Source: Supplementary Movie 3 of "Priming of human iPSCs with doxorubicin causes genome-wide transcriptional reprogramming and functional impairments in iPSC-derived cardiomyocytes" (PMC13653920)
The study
The authors give human induced pluripotent stem cells (line iPS(IMR90)-4), or cardiomyocytes differentiated from them (iCMs), a short pulse of the chemotherapy drug doxorubicin (Dox), and test how the timing of exposure affects the cells.

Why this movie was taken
It is one of four live videos, one per treatment group, used to measure contraction by tracking motion. If the number is right, these iCMs were mock-treated at the stem-cell stage, then given Dox (144 nM, 2 h) on day 7 of differentiation (iCM_Mt_Dox). The other groups are untreated, treated only as stem cells, and treated at both stages. Filming was on day 9, with a Leica DM IL LED Fluo microscope, 20x magnification, 60 frames per second, for about 20 s. Single panel, transmitted light, no fluorescent marker; colours report nothing specific. No clock or scale bar is visible.

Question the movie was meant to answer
What movement, if any, does the culture show after this treatment, where, and how often?

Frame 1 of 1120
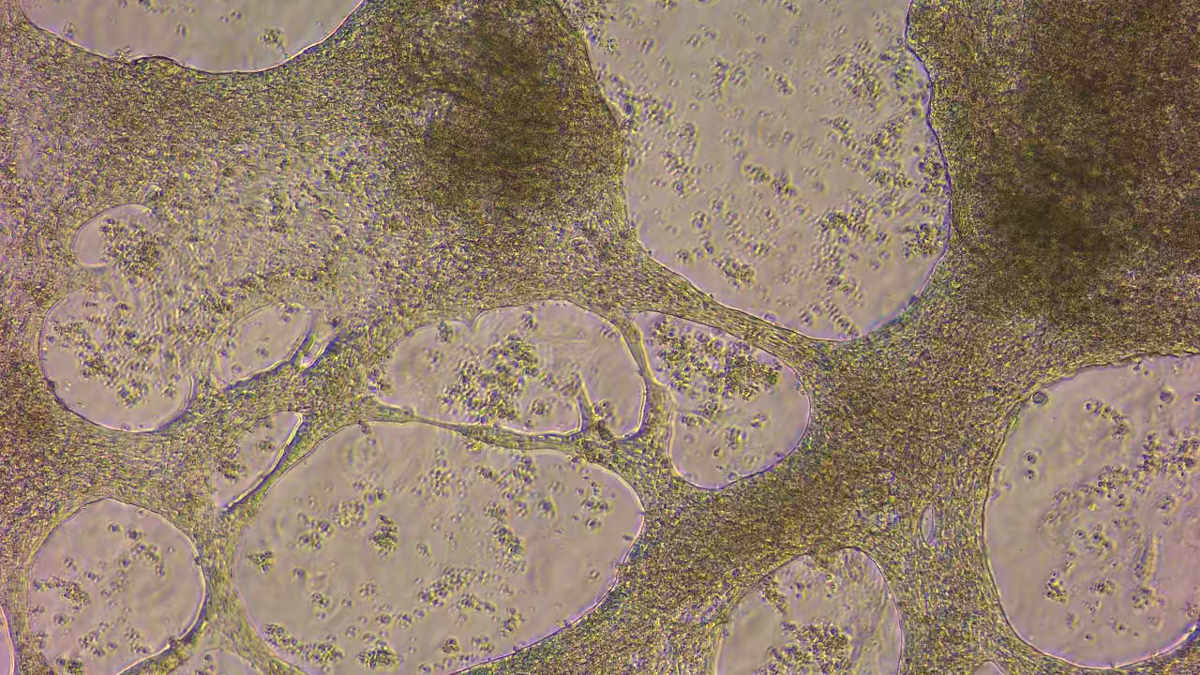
These cells are probably day-9 human cardiomyocytes derived from iPSCs, dosed with doxorubicin two days earlier if the movie number is right. They form a continuous tissue of dense, multilayered masses, darkest where light crosses the most cells, joined by broad bridges and thin cords. In the narrower bridges the cells lie lengthwise along the strand, and the openings have smooth, concave rims; both suggest that the tissue is under tension and has pulled itself back from bare substrate. Loose rounded cells and clumps lie in the openings. They are probably dead or detached, but shedding is common during cardiac differentiation, so they cannot be blamed on the drug from this frame.

In young iPSC cardiomyocytes generally, spontaneous depolarisation opens calcium channels, released calcium makes sarcomeres shorten, and gap junctions pass excitation on, so connected tissue can beat together. Doxorubicin poisons topoisomerase II, breaking DNA, and can also disturb mitochondria and calcium handling. The movie therefore tests whether pacemaking, force and conduction survive the pulse. Structurally, the network is intact and offers routes for both electrical spread and mechanical pull. A single transmitted-light frame cannot show whether it is beating, nor which of these cells are cardiomyocytes, so this serves as the reference position for any later movement.

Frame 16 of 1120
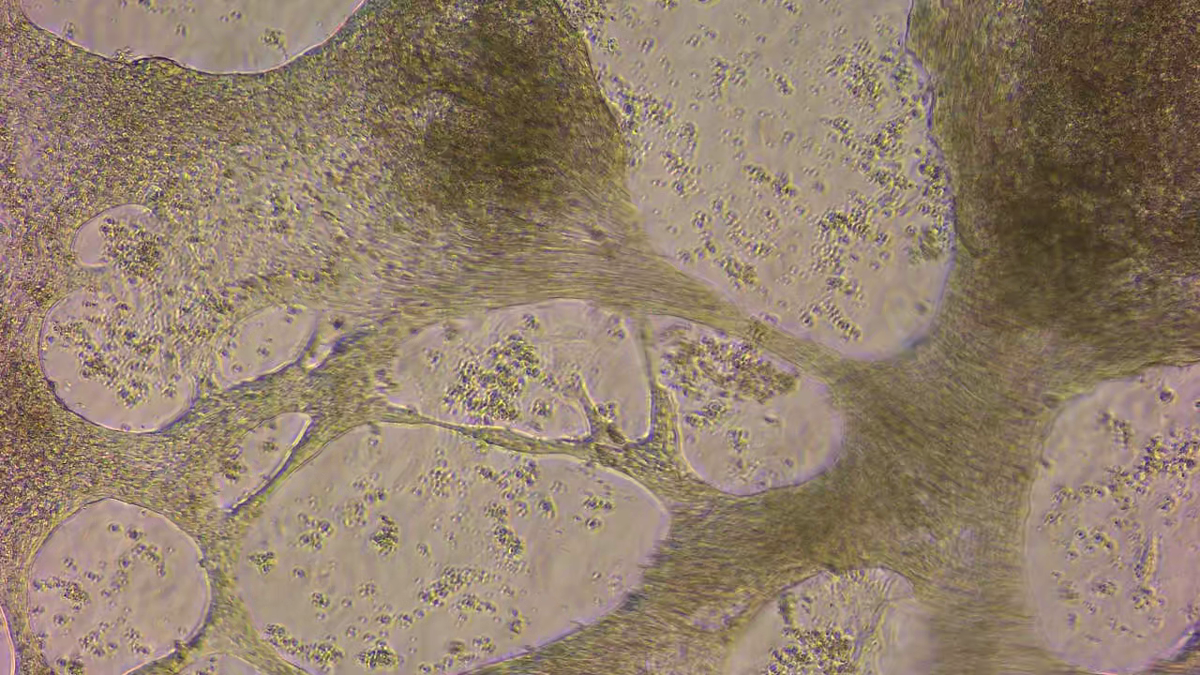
The culture is contracting, so the pacemaking and force left open in the first note are present here. The tissue rests for about the first 0.1 s, then the broad junction between the right-hand openings lurches down and to the right, streaking the image. By frame 16 (about 0.25 s) its edges are sharper, so it is slowing in a displaced position. Cell debris on bare substrate beside it stays largely in place, which rules out a stage shift.

Sarcomeres are probably shortening together after a calcium release, and the direction suggests that the strongest pull lies toward or beyond the lower right. The bridges and thin cords transmit that pull, drawing out the right ends of the central openings, while the far-left tissue barely moves. Later streaking in the upper-right mass could mean spreading excitation or passive drag; repeated frames blur the timing. Relaxation has not been seen, so there is no beat rate yet, and drug effects need the other groups.

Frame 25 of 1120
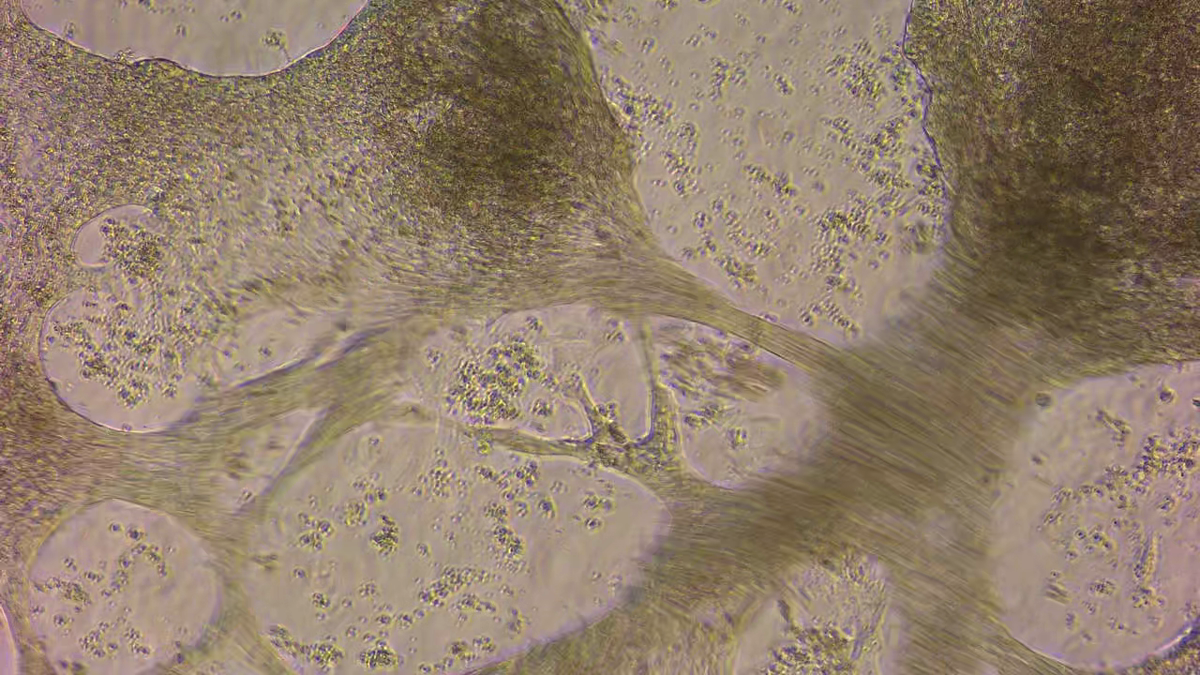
The tissue reverses direction, so the beat is now in its opposite phase. In the next distinct image after the outward lurch, at frame 23, the broad right-hand junction is sweeping up and to the left, its fibres smeared along that path and its rims shifted back toward the centre, while debris on bare substrate stays put. The cords and bridges on the left now move too, slightly rightward, so the two sides approach each other across the central network.

Simple relaxation should carry the right side back without drawing the left inward. Convergence instead suggests that cardiomyocytes in the bridges, or the masses they join, are shortening, probably by a coordinated calcium release. That makes my earlier assignment of the down-right lurch to contraction uncertain: it may have been relaxation, with this as the active pull. Delayed contraction on the left during relaxation on the right would look similar. Distinct images arrive only about every 0.13 s, with repeats between them, so neither a hold before the reversal nor its true speed can be read here.

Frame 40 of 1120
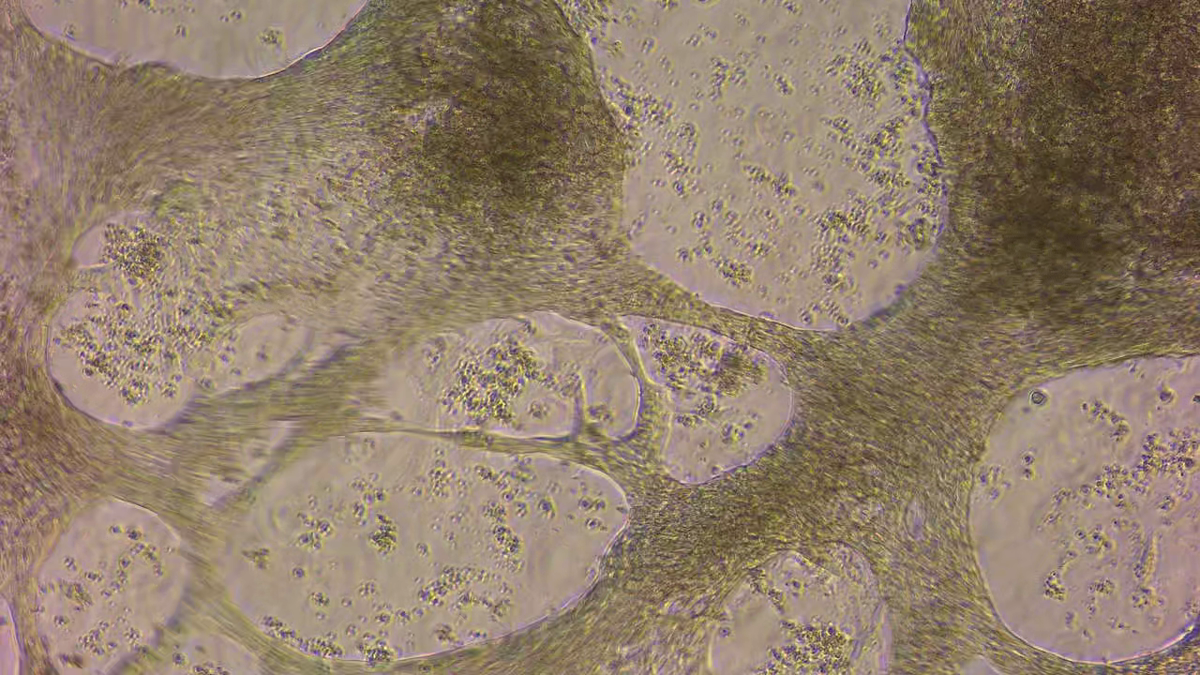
The beat now passes leftward through the network in sequence. The broad right-hand junction completes its sweep toward the centre by frame 33 (about 0.53 s) and has nearly stopped, its cells sharp again, by frame 40. The left-central bridges shift left only after that, while the far-left tissue edges inward and smears, so the lower-left opening narrows from both sides. Distinct images arrive only about every 0.13 s, so this lag is approximate.

The right side is probably relaxing: its strand below the large upper opening, straight and taut at frame 25, now curves, and a central cord bows, as if a load has been released. The inward pull around the left openings hints that cardiomyocytes there are shortening late, which would fit slow or indirect conduction, although elastic recoil could produce much of it. This weakens my previous reading of the convergence as one coordinated contraction; delayed left-sided activity during right-sided relaxation now fits better. No second beat has started, so there is still no rate.

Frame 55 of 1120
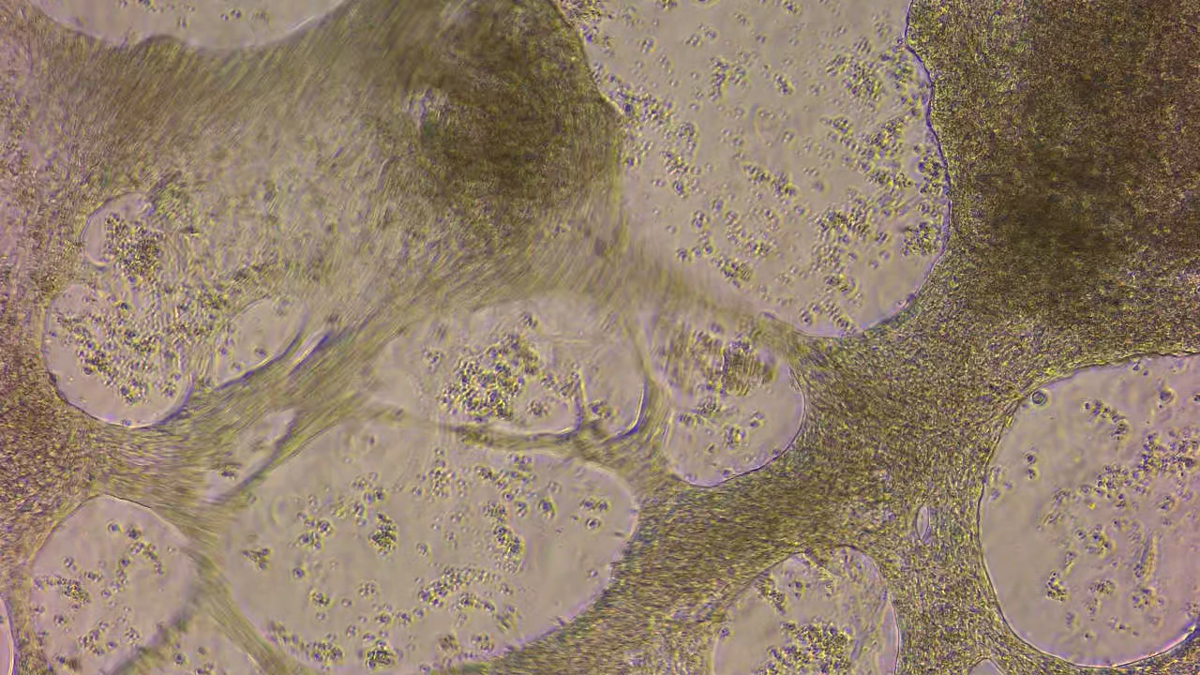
The tissue is now moving on both sides at once, in opposite phase. By frame 47 (about 0.77 s) the bridges beside the lower-left opening have nearly stopped, and by frame 55 they are returning. The upper-left tissue meanwhile slides upward, narrowing the opening above it. The broad right-hand junction drifts back toward rest and is sharp again by frame 55, while the strand below the large upper opening and neighbouring cords are now smeared.

The bridges' return probably reflects cardiomyocytes on the lower left relaxing after the late pull described earlier. The upward slide carries the upper-left tissue well past its rest position, almost three times as far as its earlier small downward drift. Recoil alone should not overshoot that much, so another group of cardiomyocytes is probably shortening there, about 0.7 s after the first lurch began. The junction's drift only undoes its overshoot and stops short of rest, so it is settling rather than starting a second beat, and there is still no rate. Regions moving at different times support staggered activation, though mechanical coupling could mimic part of it. Frames 40 and 45 look like repeats, not a rest.

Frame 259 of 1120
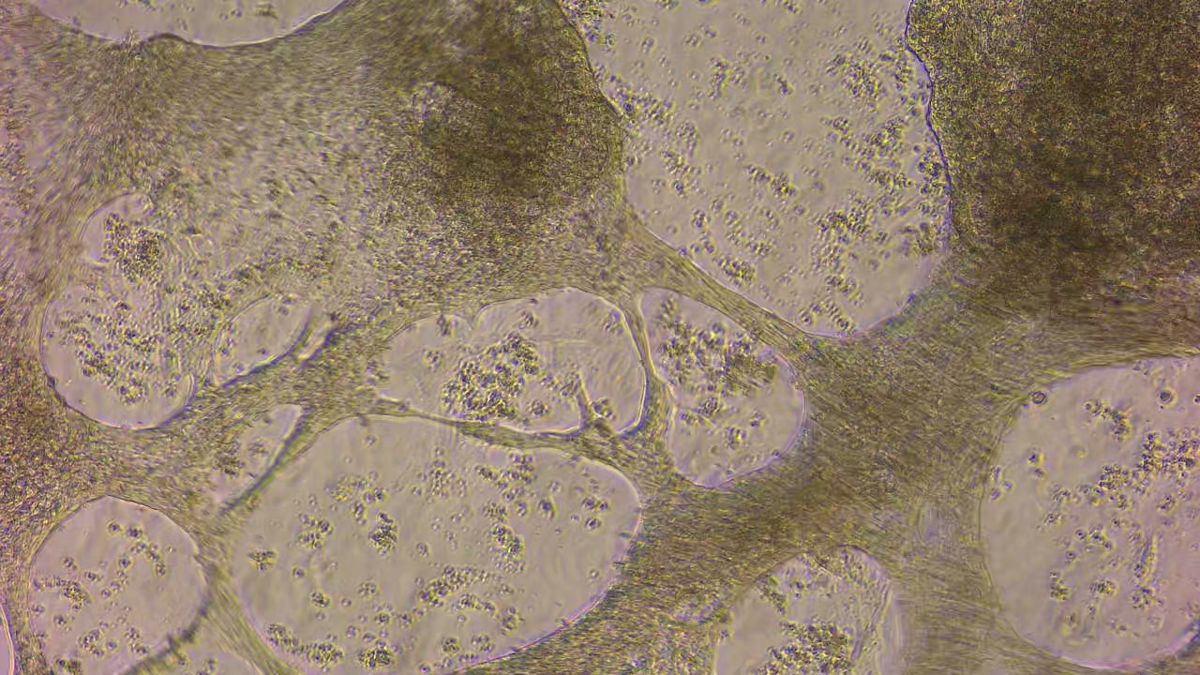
The culture keeps beating in the same order, and it speeds up. The broad right-hand junction begins its outward sweep near frames 9, 82, 151 and 213 and is smearing with the next by 259, so the interval falls from about 1.2 s to about 0.8 s, roughly 50 to 75 beats per minute. In each beat it pulls the strand beneath the large upper opening straight, swings back past rest, and settles as the left-hand bridges and then the upper-left tissue move.

Uneven frame timing could distort single intervals, but the upper-left tissue shows that the shortening is real. It is almost back at rest when the second sweep begins, partly lifted at the fourth, and still at the top of its upward slide as the sweep at 259 starts. Its slide follows each sweep by about 0.5 to 0.8 s throughout, so the pacemaker is probably firing faster while the sequence behind it is kept. Pacemaker warming or recovery after handling are guesses.

A fast departure from rest favours the lurch as active shortening, probably after calcium release, with the return as relaxation and recoil. The repeated left-sided lag supports a fixed conduction path. Openings and cords are unchanged, so the network withstands the load.

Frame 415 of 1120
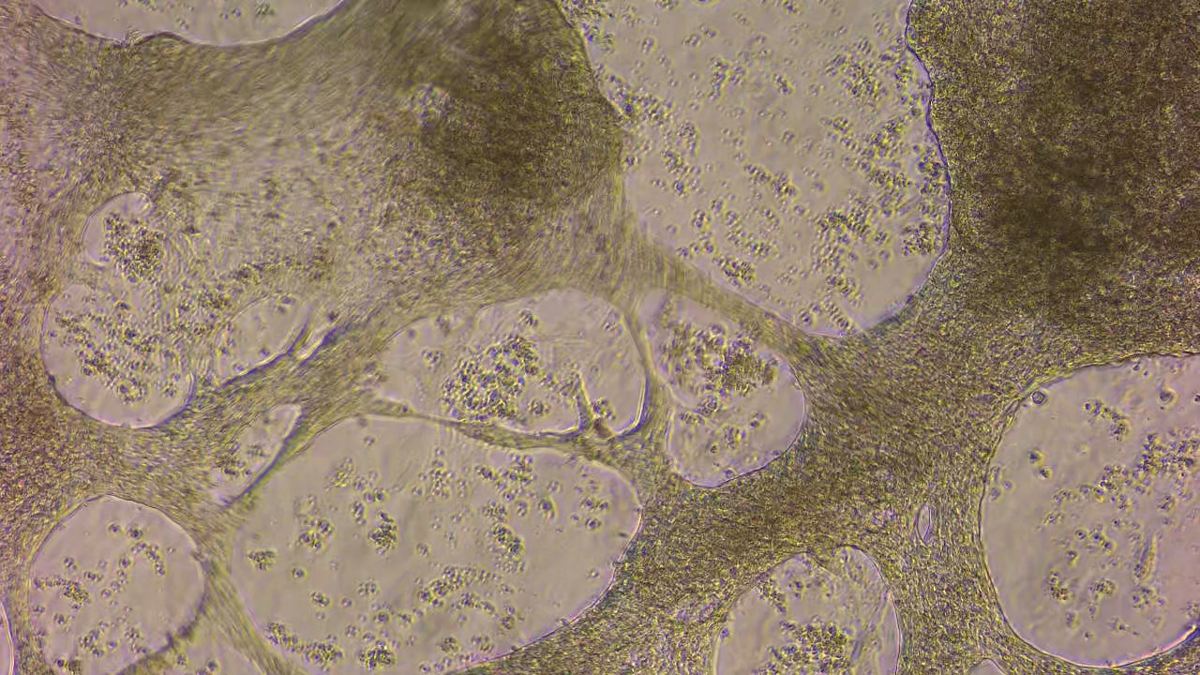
The culture is still beating with the same sequence, and the speeding-up has levelled off. The broad right-hand junction reaches full outward displacement near frames 265, 321 and 377, which puts the cycle at about 0.93 s, or 64 beats per minute.

The junction swings outward between frames 369 and 377, recoils past rest by 391 and settles by about 408. The lower-left bridges smear near frame 395, and the tissue above them still moves at 408, with the junction nearly at rest. By 415 the upper-left tissue has slowed at the top of its upward slide. In these beats it is still partly or fully lifted when the next sweep begins, so its twitch runs late into the following cycle.

Two independent pacemakers would normally drift apart, so this preserved lag, about 0.6 to 0.7 s, suggests that one region drives the other, probably through gap junctions, though mechanical pull remains possible. The small slit in the right-hand junction, blurred at frame 259, reappears at a similar size each cycle, so repeated load is not visibly tearing the tissue.

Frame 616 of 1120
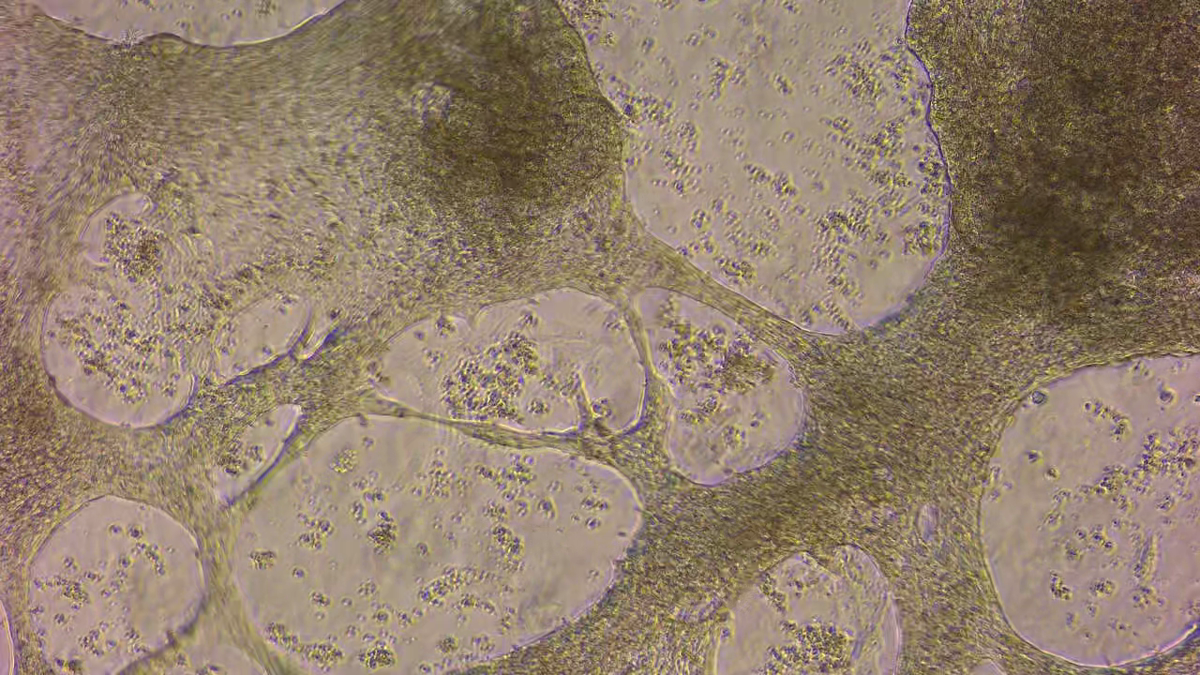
The upper-left tissue misses a beat while the rest of the network keeps going. The broad right-hand junction reaches full outward displacement near frames 431, 485, 533 and 583, every 0.8 to 0.9 s. After the sweep at 533 the junction swings back past rest and the left-hand bridges pull leftward as usual, but the upper-left tissue only drifts slightly down, returns to rest and stays sharp through 575, without its upward slide. In the next beat it slides again, near frame 609, about 0.5 s after the sweep began.

This separates active from passive motion. Since the junction and bridges moved normally without it, the upward slide is neither drag nor recoil from them; cardiomyocytes in the upper-left tissue must be shortening themselves, and that time they probably were not excited. The junction beat on, so the upper-left tissue follows rather than paces. The missed beat began while that tissue was still at the top of its previous slide, so its cells may have been refractory. Elsewhere, conduction can fail where a narrow path feeds a large mass, because too little current reaches too many cells (PMC4217357), which this geometry could also favour.

The openings, cords and small slit persist, with no visible tearing.

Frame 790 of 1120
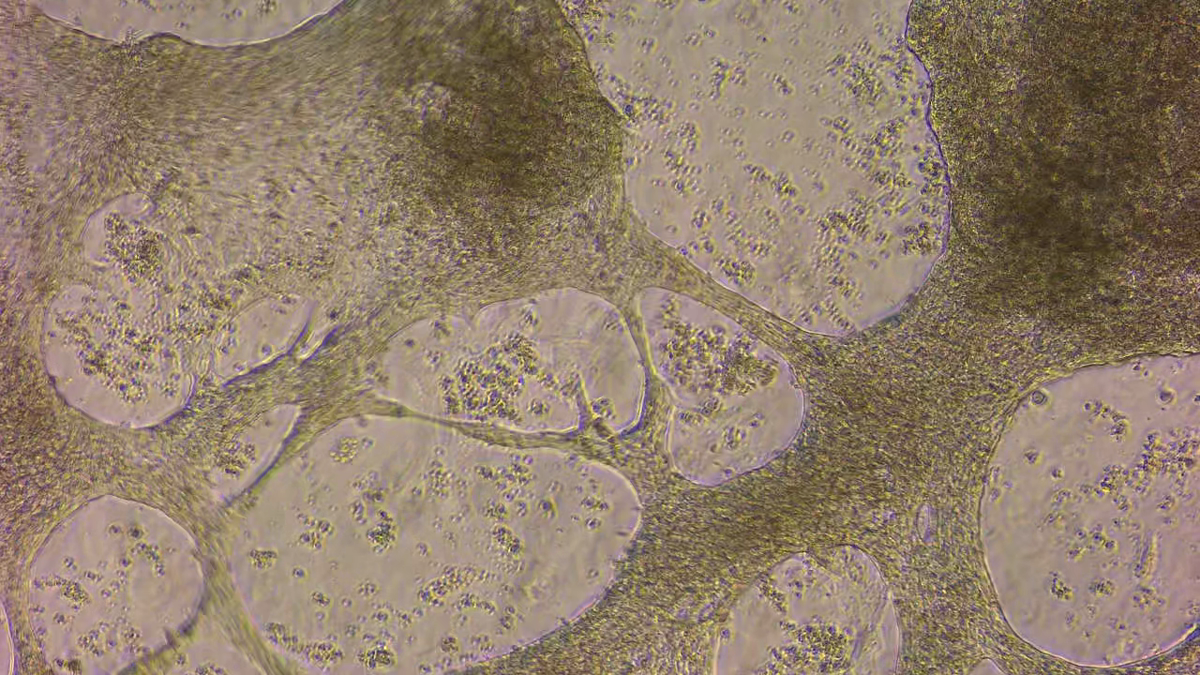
The upper-left tissue misses a second beat, so the link to it is intermittent while pacemaking holds. The broad right-hand junction sweeps fully outward near frames 629, 685 and 749, at intervals of about 0.8, 0.9 and 1.1 s. The upper-left tissue slides upward after the first, but after the sweep at 685 it drifts slightly down and lies sharp and still from 717 to 741, although the junction returns past rest and the left-hand bridges pull leftward normally. It slides again after the sweep near 743, smearing most strongly at 773 to 783, about 0.7 s after that sweep began.

As in the earlier miss, the failed beat started while the upper-left tissue was still fully lifted. That fits cells not yet recovered from their last excitation, but other beats that began in the same state were followed, so recovery is near a limit rather than absent. Conduction evidently reaches the bridges and fails beyond them.

Many loose cells in the small opening beside the junction streak along with its rim, so they are probably tethered to it or stirred by fluid. The cords, openings and slit match frame 616, so no visible break explains the missed beat.

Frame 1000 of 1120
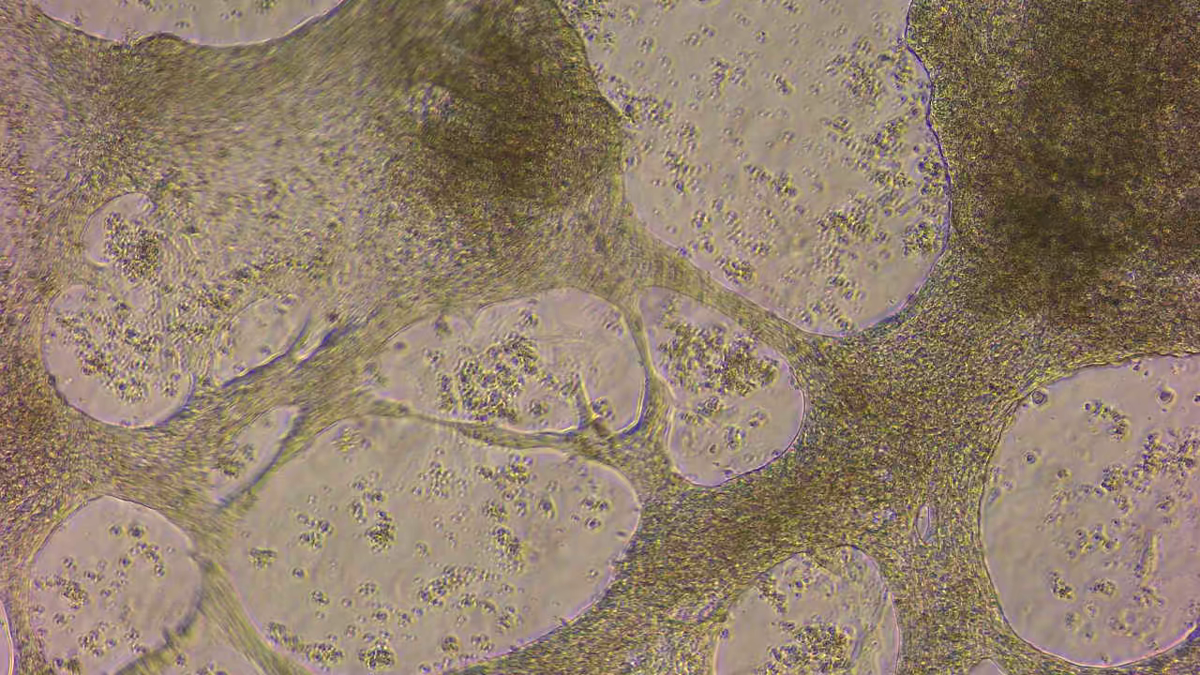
The upper-left tissue misses a third beat and then recovers, while the junction's rhythm holds. The broad right-hand junction sweeps fully outward near frames 805, 857, 911 and 961, about every 0.9 s or 68 per minute. After the sweep at 911 the upper-left tissue settles to rest by about 950 and stays sharp through the next sweep, with no upward slide. After the sweep at 961 it moves again, smearing at 993 to 1000, about 0.7 s after the sweep began.

The missed beat again began with the upper-left tissue fully lifted, as did the two before it, which keeps incomplete recovery as the likeliest cause. It also shows what the upper-left tissue does not do: the junction still swings back past rest and the left-hand bridges still pull leftward, so that overshoot does not come from the upper left. Recoil explains it poorly, since viscous drag should damp tissue this small. Cardiomyocytes in the bridges are probably shortening then and pulling the relaxing junction inward, which favours delayed active contraction there.

The openings, cords and slit are preserved, so mechanical links remain intact.

